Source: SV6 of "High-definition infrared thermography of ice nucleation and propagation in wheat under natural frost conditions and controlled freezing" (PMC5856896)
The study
The authors film wheat plants with infrared cameras, in field plots on frosty nights and in a programmed freezer, to follow how whole plants, leaves and tissues freeze. Water gives off heat as it freezes, so freezing can be detected as a local warming.

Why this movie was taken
It is a close-up of part of the oldest leaf on the primary tiller (leaf 3) of an intact plant under controlled freezing. Controlled-test plants were wheat cv. Shirley, grown 5 weeks at 13 °C, then cold-acclimated 3 weeks at 3 °C; the freezer was cooled at 2 °C/h. The movie opens with a labelled visible-light colour image of the leaf; the rest is greyscale high-definition infrared, where lighter means warmer. No dye or marker is used. Vascular bundles, including the midrib, run lengthwise along the leaf. Scale bar 1 mm. An h:m:s clock is printed on the infrared frames; the caption calls the event real-time, but whether playback speed is constant is unsure.

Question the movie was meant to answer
As the leaf is cooled, where and when does heat from freezing appear, and how does its pattern change over time?

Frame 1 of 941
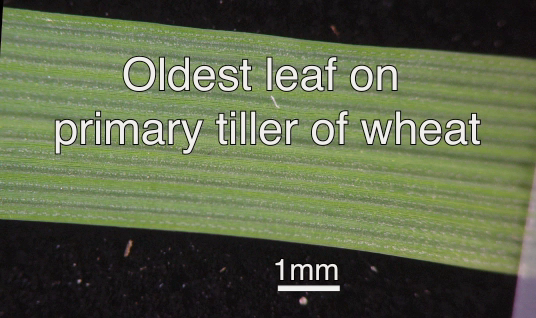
This wheat leaf blade is built as parallel lanes. Lengthwise vascular bundles carry water in xylem and sugars in phloem, with chlorophyll-rich mesophyll and its air spaces between them, all under a waxy epidermis. The blade, a little over 3 mm wide here, shows this plan as alternating darker and lighter stripes. The fine pale dots in rows along them are probably stomata or short epidermal cells and hairs, and surface ridges may contribute to the striping, so I would not assign each stripe to a vein.

The leaf is still attached to its plant and was cold-acclimated for three weeks. In cereals generally, acclimation raises sugars and fructans and alters membranes, helping cells tolerate the water loss that ice imposes. Leaf water can supercool until ice nucleates or arrives from elsewhere in the plant. Ice usually grows first outside the living cells, in xylem and wall spaces, and then draws water out of them. Each step releases latent heat, so the infrared view will test whether freezing follows the veins, and when other tissue joins.

For now the blade looks flat, evenly pigmented and intact, with no water-soaked patches or visible frost. This visible-light image gives anatomy only; it carries no temperature information, so it cannot report freezing.

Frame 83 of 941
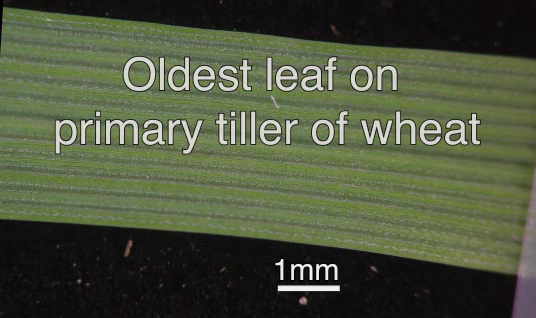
The leaf shows no biological change over this interval. The blade, its lengthwise lanes and the rows of pale surface dots all keep the same form and position, as expected if this is one still photograph held on screen. The whole image dims slightly, but the printed lettering dims with the leaf, so this is probably a fade towards the infrared footage.

That matters because real freezing can darken a leaf. In other leaves, ice or water displaced into the mesophyll air spaces reduces light scattering, giving a patchy, water-soaked look. Here the darkening is even across the lanes, with no patch or advancing edge, so it gives no evidence of ice. Whether the leaf's water is still liquid and supercooled cannot be judged until the infrared view reports temperature.

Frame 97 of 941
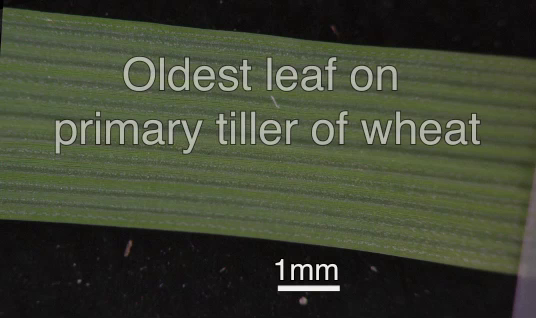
The leaf again shows no biological change. Its margins, lengthwise lanes and rows of surface dots hold their positions while the still photograph and its title lose brightness and contrast together. No lane darkens ahead of its neighbours and no boundary travels along the blade, as ice spreading from a vein might be expected to produce. This supports the earlier reading of a fade towards the infrared footage. One small correction is that the scale bar and its label stay bright, so not all of the lettering dims.

The photograph therefore still says nothing about whether the water in xylem, cell walls or mesophyll is liquid, supercooled or frozen. Its value is as a map: if the infrared view keeps the same framing, which is not yet certain, the first heat could be compared with these lanes to ask whether ice follows the vascular bundles or begins between them.

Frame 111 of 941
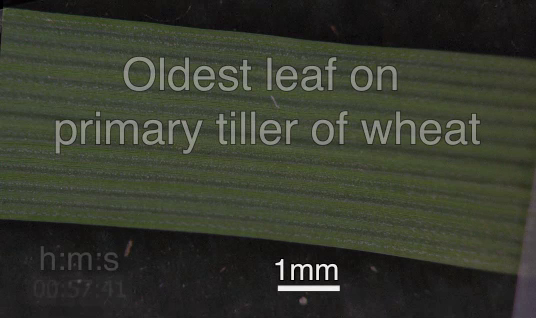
The leaf still shows no biological change. Its margins, lanes and rows of surface dots stay in place as the photograph fades evenly, and the infrared recording's clock now emerges through it, reading about 00:57:41. This confirms the earlier reading that the dimming is a transition between two recordings and not water-soaking or ice in the mesophyll. While the two are blended, leaf brightness cannot be read as temperature.

The clock does suggest that the infrared record joins the leaf well into a longer run. If it was counting during the 2 °C/h ramp, the freezer would have dropped nearly 2 °C since zero, but neither its starting point nor the leaf's temperature is given. The leaf's water may be supercooled by now, with ice either absent or already elsewhere in the plant. Only a local warming in the clean infrared view could show ice forming here.

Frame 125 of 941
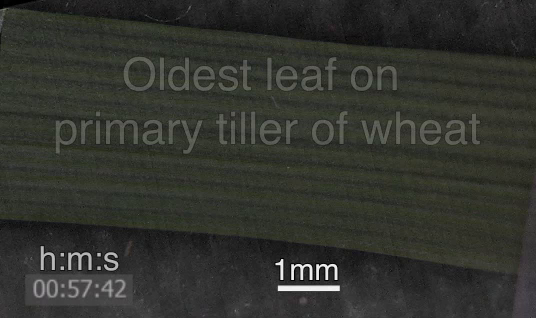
The leaf shows no sign of freezing yet: no lane or patch warms against its neighbours as the infrared view replaces the photograph. The greening and the surface dots fade because pigment and visible-light scattering do not register in thermal infrared, so this is not loss of chlorophyll or water-soaking.

The blade keeps a single pair of margins through the blend, with no doubled edge. This supports the point left open earlier, that both views share nearly the same framing, so heat could be placed against the lengthwise lanes. The surroundings lighten while the blade stays dark, hinting that the leaf is the cooler surface, but the mixed image and possible differences in emissivity make that tentative.

The clock advances from 00:57:41 to 00:57:42. At 2 °C/h the freezer drops less than 0.001 °C in a second, so an abrupt, lane-shaped warming would point to latent heat from ice. Its absence fits water still liquid here, probably supercooled, but cannot yet prove it.

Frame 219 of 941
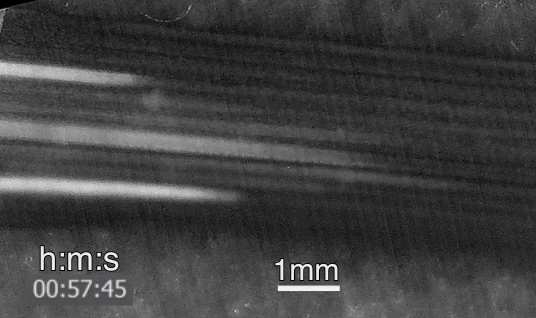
Ice has reached this part of the leaf and is running lengthwise through it. For about three seconds the blade stayed uniformly cool. Then, within 00:57:45, one thin, faint lane beside the middle of the blade warms first, and two more faint lanes follow in the central third. Only then do three stronger lanes warm: a broad one near mid-blade and a bright one on either side. The warmth is latent heat, so water in these lanes had been supercooled, as earlier suspected.

Every lane parallels the veins and is warm right to the same edge of the view, so ice arrived from elsewhere in the leaf or plant. Other work traces wheat leaf freezing to the xylem (PMC8137482), whose continuous sap offers an open path. The strong fronts have gone about 2, 4 and 6 mm, but the leading faint lane has gone about 7 mm. The faint lanes are probably smaller or deeper bundles with less water to freeze.

A small warm spot lies ahead of the shortest strong front, in a faint lane that has already frozen. It is probably a cross-vein or a separate freezing pocket. Most tissue between the lanes stays cool.

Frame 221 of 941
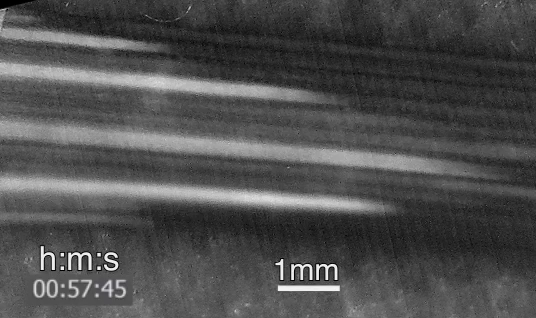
Ice is advancing along the veins already freezing and entering new ones nearer both margins. The three strong lanes extend by about 2 to 3 mm, and at least two fresh lanes warm: a strong one on one flank, nearly 3 mm long, and a fainter one on the other. A further trace of warmth shows at the first flank's edge. Faint lanes in the central third led, strong lanes beside them followed and marginal lanes come last, so ice probably reaches the veins in sequence from near the midrib outward.

The advance occurs as one jump within 00:57:45, so the recording limits timing: the fronts move at least a few millimetres per second.

The weak warmth between the strong lanes has advancing tips of its own, arranged as narrow faint lanes. Small veins there are therefore probably freezing too, with conducted heat blurring them, while the mesophyll mostly is not. The small warm spot has drawn out into a short bar across the blade between two strong lanes, where it stays warmer than tissue on either side. That favours a cross-vein, which would let ice pass between neighbouring bundles.

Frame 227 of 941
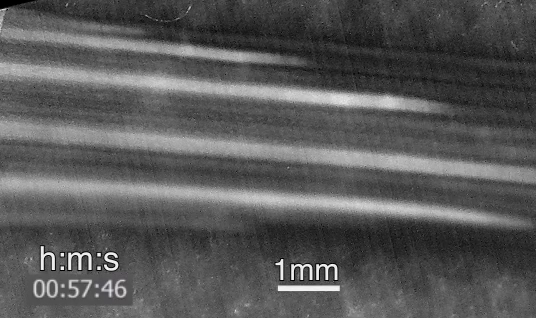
Ice keeps running along every vein it had entered, and the veins advance at similar rates. The two strong flanking lanes and the newer one beside the upper margin each lengthen by about 2 mm, the faint marginal lanes by about 1.5 mm, and the central front passes out of view. Their order is unchanged, so the stagger probably comes mainly from when ice entered each vein. Successive advances are now under 1 mm, so the earlier 2 to 3 mm jump probably reflects uneven recording rather than a burst of ice growth.

The flanking veins are warmest in the stretch behind their fronts, and their older parts dim while tissue alongside warms slightly. Each xylem segment probably releases a brief pulse of latent heat that then spreads sideways; the mesophyll still shows no freezing front of its own.

Ice also appears to move across the blade. A narrow warm spur leaves the newer vein at a right angle towards the margin, ahead of the outermost lane, as expected if ice enters a transverse vein from the side. A patch beside the opposite strong vein likewise warmed ahead of the faint lane there.

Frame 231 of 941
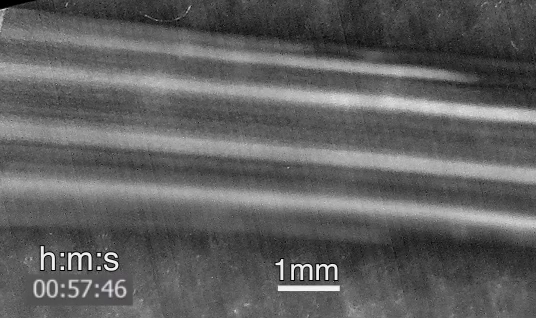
Ice has now run the visible length of all three main veins, and the marginal veins are still freezing. The fronts in both strong flanking veins have left the view, while the newer vein near the upper margin gained about 2.7 mm and the faint lane at the opposite margin about 2 mm. Recorded advances alternate between small steps and jumps, but over their whole runs the fronts average roughly 12 to 16 mm/s by the clock. Such fast, lane-bound growth fits ice following continuous supercooled xylem water.

Older stretches of the frozen veins keep dimming and their edges soften as the tissue beside them warms slightly, as expected if a brief latent-heat pulse is conducted outward. The mesophyll still has no front of its own.

A faint warm patch has appeared at the upper margin, ahead of the outermost faint lane. A narrow warm bar joins it to the newer vein, so ice has probably crossed there through a small transverse vein. The outermost vein is thus freezing both from its own lengthwise front and from its neighbour.

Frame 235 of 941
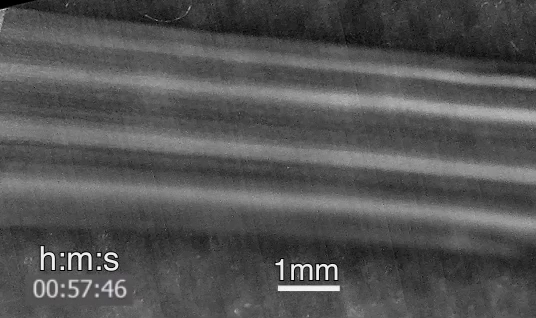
Ice has now run through all four strong veins within view and is finishing the outermost ones. The front in the newer vein near the upper margin has left the field. The faint lane at the opposite margin gains roughly 2 mm, close to the pace of earlier fronts, so even this weak lane probably carries ice along its own continuous water path, with less water to freeze.

The outermost lane at the upper margin has also lengthened past the warm patch, which is now absorbed into a faintly warm strip. The patch probably marks ice that arrived sideways through a cross-vein and met ice growing lengthwise.

The veins dim along their length, including stretches frozen only moments ago, as their latent-heat pulse spreads into tissue and air. The surroundings darken together with the leaf here, so a display shift exaggerates the dimming; measured against those surroundings, the tissue between the veins gains a little warmth while the veins lose it. That is the exchange expected if heat is conducted out of the bundles. The mesophyll still shows no freezing front of its own.

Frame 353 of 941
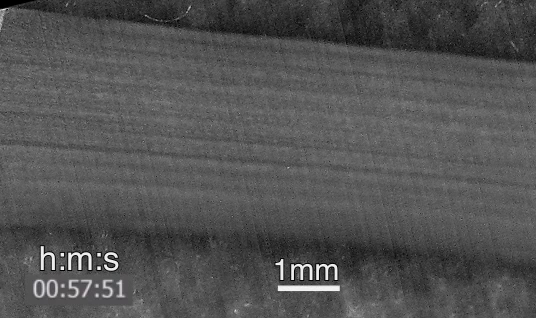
The vein freezing pulse is over, and its heat has spread through the blade. Within about a second of the last fronts passing, the warm vein lanes fade to weak traces, and by 00:57:48 they have nearly merged with tissue that is now lighter than it was between the glowing veins.

With strong veins a little under 1 mm apart, conduction through wet tissue should even out temperature in about a second, matching this pace. The fading therefore marks the end of rapid heat release, not thawing: ice probably remains in the xylem.

Freezing has not stopped altogether. About two seconds after the last vein front, from roughly 00:57:48.5, small faint spots begin to warm abruptly away from the strong lanes: first a pair close to the upper margin and others near the lower margin, then another near the upper margin at 00:57:49 that spreads and fades over nearly a second. They are far weaker than the veins and do not join into a front. Probably they are small pockets of supercooled water, perhaps a few mesophyll or epidermal cells or a vein ending, freezing one at a time. Most of the mesophyll probably still holds liquid water.

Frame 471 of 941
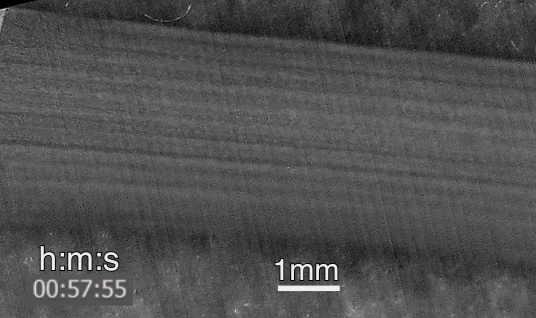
The blade is slowly losing the heat that vein freezing released, while tiny pockets of tissue go on freezing within it. Between 00:57:51 and 00:57:55 the leaf dims slightly across its whole width, both margins included, and the middle stays warmest. This fits thin margins with little stored heat cooling to the air at least as fast as the thicker tissue near the midrib.

Against this decline, one to three faint spots a second warm abruptly, then broaden and fade within about a second. One appears in mid-blade at 00:57:53, about 0.3 mm long and drawn out along the leaf; two or three follow near the upper margin at 00:57:54 to 00:57:55. Each probably marks a small volume of supercooled water freezing, its heat spreading by conduction. Their scatter, with no track leading to them, suggests that ice is not sweeping outward from the veins as a front.

The pockets are too few and small to offset cooling. Ice probably remains in the xylem, and most mesophyll water is probably still supercooled, although slow ice growth in cell walls could go unseen.

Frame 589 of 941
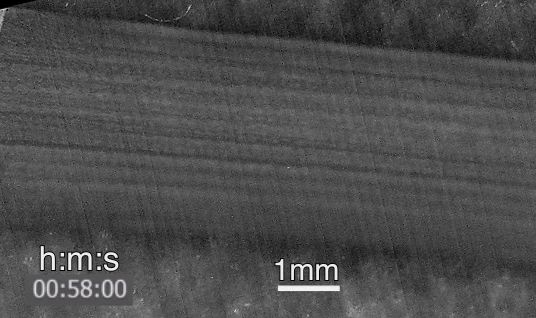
Small pockets of tissue keep freezing while the blade as a whole still cools. From 00:57:55 to 00:58:00 the leaf dims only slightly and gradually, the lower margin staying coolest. The freezer's 2 °C/h ramp accounts for only about 0.003 °C in five seconds, so the cooling is probably the blade relaxing back toward air temperature.

Scattered faint spots continue at a few per second, and a cluster comes near 00:57:58.5: a clear spot in mid-blade, about 0.2 to 0.3 mm wide at first, a fainter one 1.5 mm along the same lane within about a tenth of a second, and another at the lower margin a moment later. Each appears abruptly, then widens and dims within about a second, as a brief release of latent heat should. Their near coincidence could be chance, or ice could have run unseen along a small vein and entered several pockets.

No continuous front enters the mesophyll about 14 seconds after the veins froze. Bundle-sheath walls or interrupted water paths may be holding ice back in most places while single pockets give way. The dark lengthwise lanes keep their places, which supports leaf structure over new ice.

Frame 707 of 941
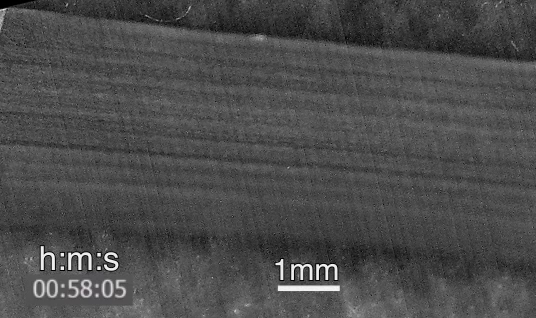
A marginal strip of tissue has frozen as a front, about 16 seconds after ice ran through the veins and on top of the continuing scattered spots. Near 00:58:01.5 a stretch of the extreme upper margin well inside the view warms, and the warmth runs both ways as a chain of bright beads, covering about 4 mm within half a second, over 6 mm within a second and almost the whole visible margin soon after. The bright pulse fades behind the tips but leaves the margin mildly warm. Ice therefore starts, or breaks in from frozen tissue, within view. Each tip averages about 3 to 4 mm/s, well below the vein fronts, which suggests a narrower or less continuous water path, perhaps cell to cell along the margin. The outermost vein's earlier freezing had evidently left this water supercooled.

A round spot about 0.2 mm wide then flashes in mid-blade and fades within a second. It lies exactly where a weaker spot flashed five seconds earlier, so two pockets there, perhaps at different depths, probably froze separately. Small spots follow at the margin. Whether the water lies inside cells or between them cannot be resolved.

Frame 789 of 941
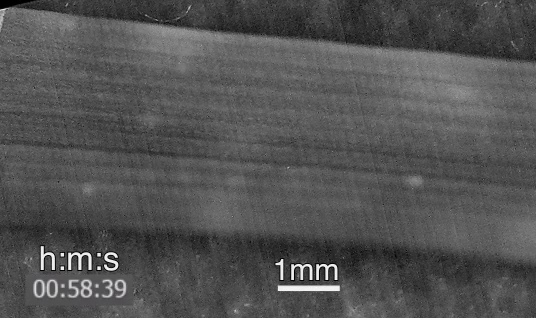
Freezing is now spreading through the tissue between the veins as scattered small events that become steadily more common. The record skips from 00:58:05 to 00:58:11, so what the leaf did in that gap is unknown. Afterwards no more than one or two distinct brief spots show in each view up to about 00:58:20, but by 00:58:35 to 00:58:39 roughly ten appear at once. They are about 0.2 to 0.4 mm wide, lie at unrelated places from margin to midrib, and most are gone by the next view under a second later. Each probably marks a small pocket of supercooled water, perhaps mesophyll, that freezes quickly and loses its heat sideways.

Broader warm patches also build, mainly near both margins and across one part of mid-blade, strongest after 00:58:28. These outlast any single flash, suggesting many overlapping pocket freezings or slower growth of ice through cell walls; a display shift could lighten the blade evenly, but not in local patches. The lower margin away from its patch first cools further, to about 00:58:24, and then warms.

The mesophyll therefore seems divided by poor water continuity, with ice entering pocket by pocket. Playback now covers roughly ten times more clock time per frame, so flashes falling between frames are missed.

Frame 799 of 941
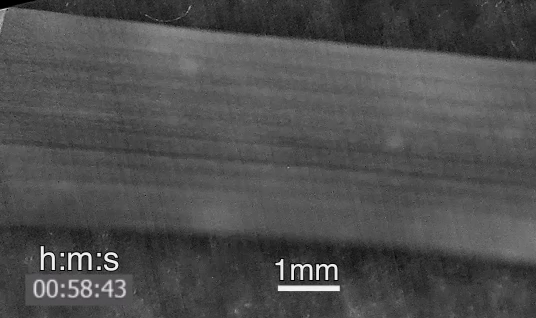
The tissue between the veins keeps freezing pocket by pocket, each pocket apparently independently. From 00:58:39 to 00:58:43 every view catches several new warm spots, often about ten across the blade, including one at the lower margin, a bright one in the upper half, then two close to one end of the view. Bright spots are mostly gone by the next view, under a second later. That fits a tiny volume of supercooled water freezing abruptly and losing its heat sideways. Flashes this brief can fall between recorded frames, so the visible spots undercount the events.

Most sites do not flash twice. One near the upper margin warms at 00:58:40 and faintly again at 00:58:43, perhaps adjoining pockets. The marginal patches persist, and one contains a flash, supporting clustered freezing there, though slow ice growth in cell walls remains possible. Ice could be inside or outside the cells.

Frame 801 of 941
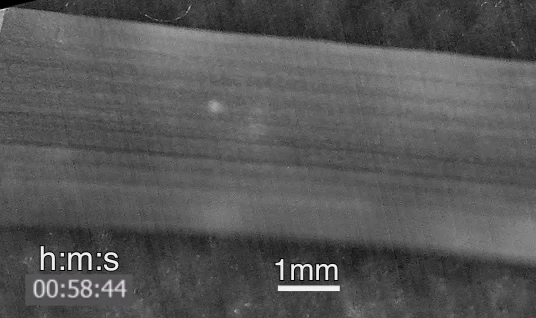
Supercooled pockets in the tissue between the veins keep freezing one by one. As the clock moves from 00:58:43 to 00:58:44, a bright spot about 0.25 mm across appears in the upper-middle part of the blade, while the two spots seen just before, one near the upper margin and one farther along mid-blade, fade out. A softer warm patch, possibly two merged spots, also appears roughly 0.7 mm from the new one. It is probably one or two pockets that froze a fraction of a second earlier, because heat conducted through wet tissue spreads about half a millimetre in that time. A deeper pocket warming the epidermis indirectly could look similar.

No warm track joins the bright spot to the softer patch, so independent freezing remains likelier than a front, although ice passing briefly between neighbouring pockets could be missed. The patch at the lower margin persists, again suggesting repeated freezing or slower ice growth there. Most tissue between the veins shows no new flash.

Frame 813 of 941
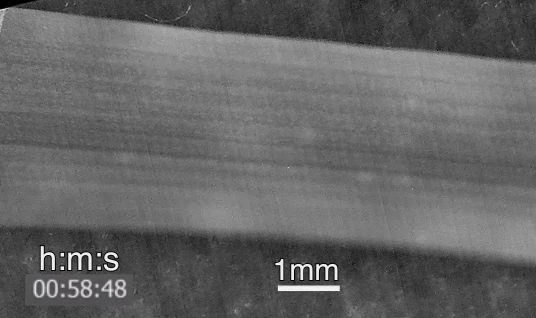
Pockets between the veins go on freezing at a high rate, and the blade is now warming as a whole. Between 00:58:44 and 00:58:48 every view shows new warm spots, with at least five scattered across the blade at 00:58:44. Later ones appear in the lower half, near the lower margin and in mid-blade, and most are gone by the next view. Flashes are no more frequent than a few seconds earlier, yet the steady warming gathers pace, so heat too diffuse to show as separate spots is probably adding to theirs.

The blade grows lighter while its surroundings barely change, so the tissue is probably gaining latent heat faster than it loses it, with display rescaling less likely. The patches at the lower margin persist and strengthen, consistent with many overlapping freezings or slower ice growth in cell walls.

Two spots at 00:58:48 lie about 0.7 mm apart along one lane, near a faint spot seen a second earlier. Ice may pass between neighbouring pockets along the veins, but no warm track connects them, and elsewhere the sites still look independent. Whether the ice lies inside or outside the cells remains unresolved.

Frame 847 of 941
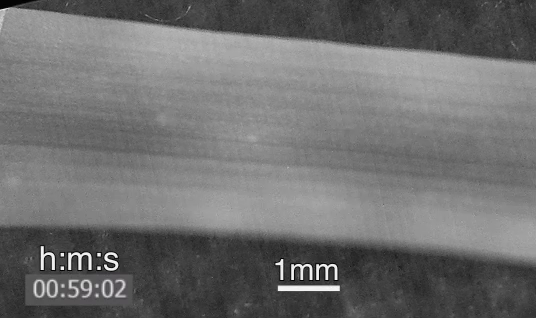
Freezing between the veins now releases enough heat to keep the whole blade warming. Over the 14 seconds to 00:59:02 the blade lightens steadily while its surroundings hardly change, and the patches near both margins broaden and blend into warm bands. Earlier the lower margin was the coolest part because it lost heat fastest; now both margins are warmer than the midrib region. Heat from the air or the veins would not easily cause that reversal, so ice is probably still forming in marginal tissue.

New spots keep flashing, including at the lower margin at 00:58:53 and in mid-blade at 00:59:02. Some heat is now drawn out lengthwise: short warm dashes lie along one lane at 00:58:58, and a diffuse patch about 1 mm long appears in mid-blade at 00:59:00. Ice may pass between neighbouring pockets along the strips between veins, with the veins limiting sideways spread, though near-simultaneous separate freezings would look similar. Gradual ice growth in cell walls could also add to the steady warming.

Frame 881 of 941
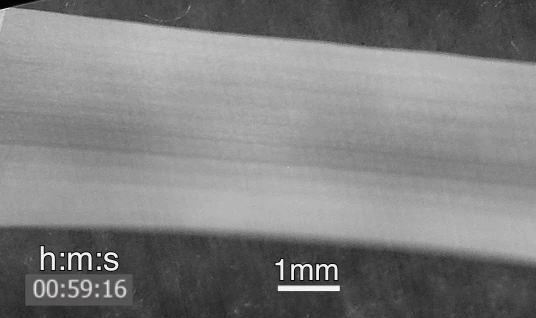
Freezing between the veins is changing from separate flashes toward broad, sustained heat release. The blade keeps warming through 00:59:16 while its surroundings barely change, and the marginal bands spread inward. A warm area about 1.5 mm long also grows in mid-blade, where a diffuse patch and then a spot appeared at 00:59:00 to 00:59:02. It now divides the cooler midrib zone in two. Its persistence, unlike the earlier isolated flashes, suggests that freezing continues there. The remaining cool stretches may have frozen less so far, or may be thicker tissue that warms slowly.

Distinct flashes thin from two or three per view to one or none, but do not stop: a beaded dash about 0.7 mm long lies along one lane at 00:59:09, again fitting lengthwise spread along a file of cells, two spots show at 00:59:13 and one in mid-blade at 00:59:14. Fewer supercooled pockets may remain, or each may rise less above tissue already warmed toward its freezing point. The continued warming could come from many overlapping small freezings, or from wall ice drawing water out of living cells; heat alone cannot separate these.

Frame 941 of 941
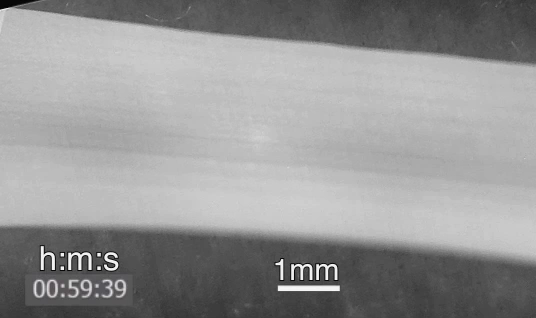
Freezing between the veins continues to the end of the movie, and the midrib region is now catching up with the margins. From 00:59:16 to 00:59:39 the midrib region brightens most and the two cool stretches fade, while the extreme upper margin levels off relative to its surroundings. The surroundings also lighten somewhat, so part of the overall brightening may be display or stray warmth. Conduction should erase millimetre-scale differences within seconds, yet this one lasted tens of seconds. The margins were therefore probably releasing more heat for their thickness, and ice is probably now forming more in midrib tissue. Approach to a common freezing temperature would also even out the blade.

Few flashes stand out: a bright one in the upper half at 00:59:18, weaker ones over the next few seconds, and a spot about 0.4 mm wide in mid-blade at 00:59:39. The last lies in the area already warming since 00:59:00, so some pockets there had stayed supercooled while neighbours probably froze.

The midrib region is still warming when the record ends, so freezing is unfinished. Heat alone cannot show whether ice is inside cells. Earlier infrared work in wheat found full recovery after two visible freezing stages (PMC8137482); if these are the same stages, most cells probably survive.

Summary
A wheat leaf carries water in parallel xylem lanes, separated by mesophyll divided by air spaces. Its water can supercool until ice arrives, and each freezing step then releases heat. The blade stayed cool until 00:57:45, when ice entered from outside the view. It ran first along thin, faint lanes near mid-blade, then along the strong veins and last along the marginal ones, averaging roughly 12 to 16 mm/s, with probable crossings through transverse veins. The vein heat spread through the blade by about 00:57:48 and then slowly declined.

From about 00:57:48.5, only two seconds after the last vein front, small faint spots began to flash between the strong veins at a few per second, probably supercooled pockets freezing separately. Near 00:58:01.5 a strip at the upper margin froze from within the view, each tip moving at about 3 to 4 mm/s. Flashes became most numerous around 00:58:35 to 00:58:46, then thinned while the whole blade warmed to 00:59:39, margins first and the midrib region later. Freezing between the veins was probably outpacing heat loss and was unfinished when the record ended. Heat alone cannot show whether ice formed inside or outside cells, or whether the cells survived.

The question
The movie answers this clearly for the veins and partly for the tissue between them. Heat first appears at 00:57:45 as a faint lengthwise lane (frame 209), and stronger lanes join within about a second (frames 215 to 235). It then evens out and fades (frames 353 to 589), but sparse, weak spots already flash during this decline (from about frame 291, clearest near frame 545). A marginal front follows (frames 619 to 660), then increasingly common flashes (frames 733 to 813) and broad, sustained warming (frames 799 to 941). The origin of the ice lies outside the view, the tissue that freezes between the veins is inferred and no temperature is given. Playback is close to real-time until 00:58:05, skips to 00:58:11 and is then about ten times faster; vein fronts advance in jumps, so speeds are approximate. Another movie of this study shows the same order in whole leaves: a brief first warming, a fading, then a stronger, lasting one.

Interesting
1. Vein ice did not sweep into neighbouring tissue. Only scattered pockets froze for many seconds, although they began within about two seconds. The sheath around the bundles, or air gaps, may block ice in most places. The lack of a front is clear, but the barrier is a guess, and slow wall ice could be missed. Infiltrating air spaces with water, or comparing leaves with altered sheath walls, would test it.

2. Tissue between veins froze largely as separate, brief spots. In dwarf bamboo leaves, pieces of tissue bounded by veins freeze one by one and die (PMC4292310), and a diffuse second freezing kills potato leaves (PMC6914373). Wheat, however, recovered after two visible freezing stages (PMC8137482), so flashes here need not mean cell death. I am fairly confident of the pattern, not of its cause or the cells involved. Cryo-microscopy of leaves fixed just after flashes, with viability staining of thawed replicates, could locate the ice and show which cells die.

3. The margins became warmer than the midrib region for tens of seconds, having been cooler than mid-blade after the veins froze. Marginal tissue may freeze earlier because of lower solute content or different wall structure. I am moderately sure, since thickness also affects warming. Calibrated thermography with local measurements of thickness, water and sugars would separate these, with non-acclimated leaves showing whether acclimation matters.

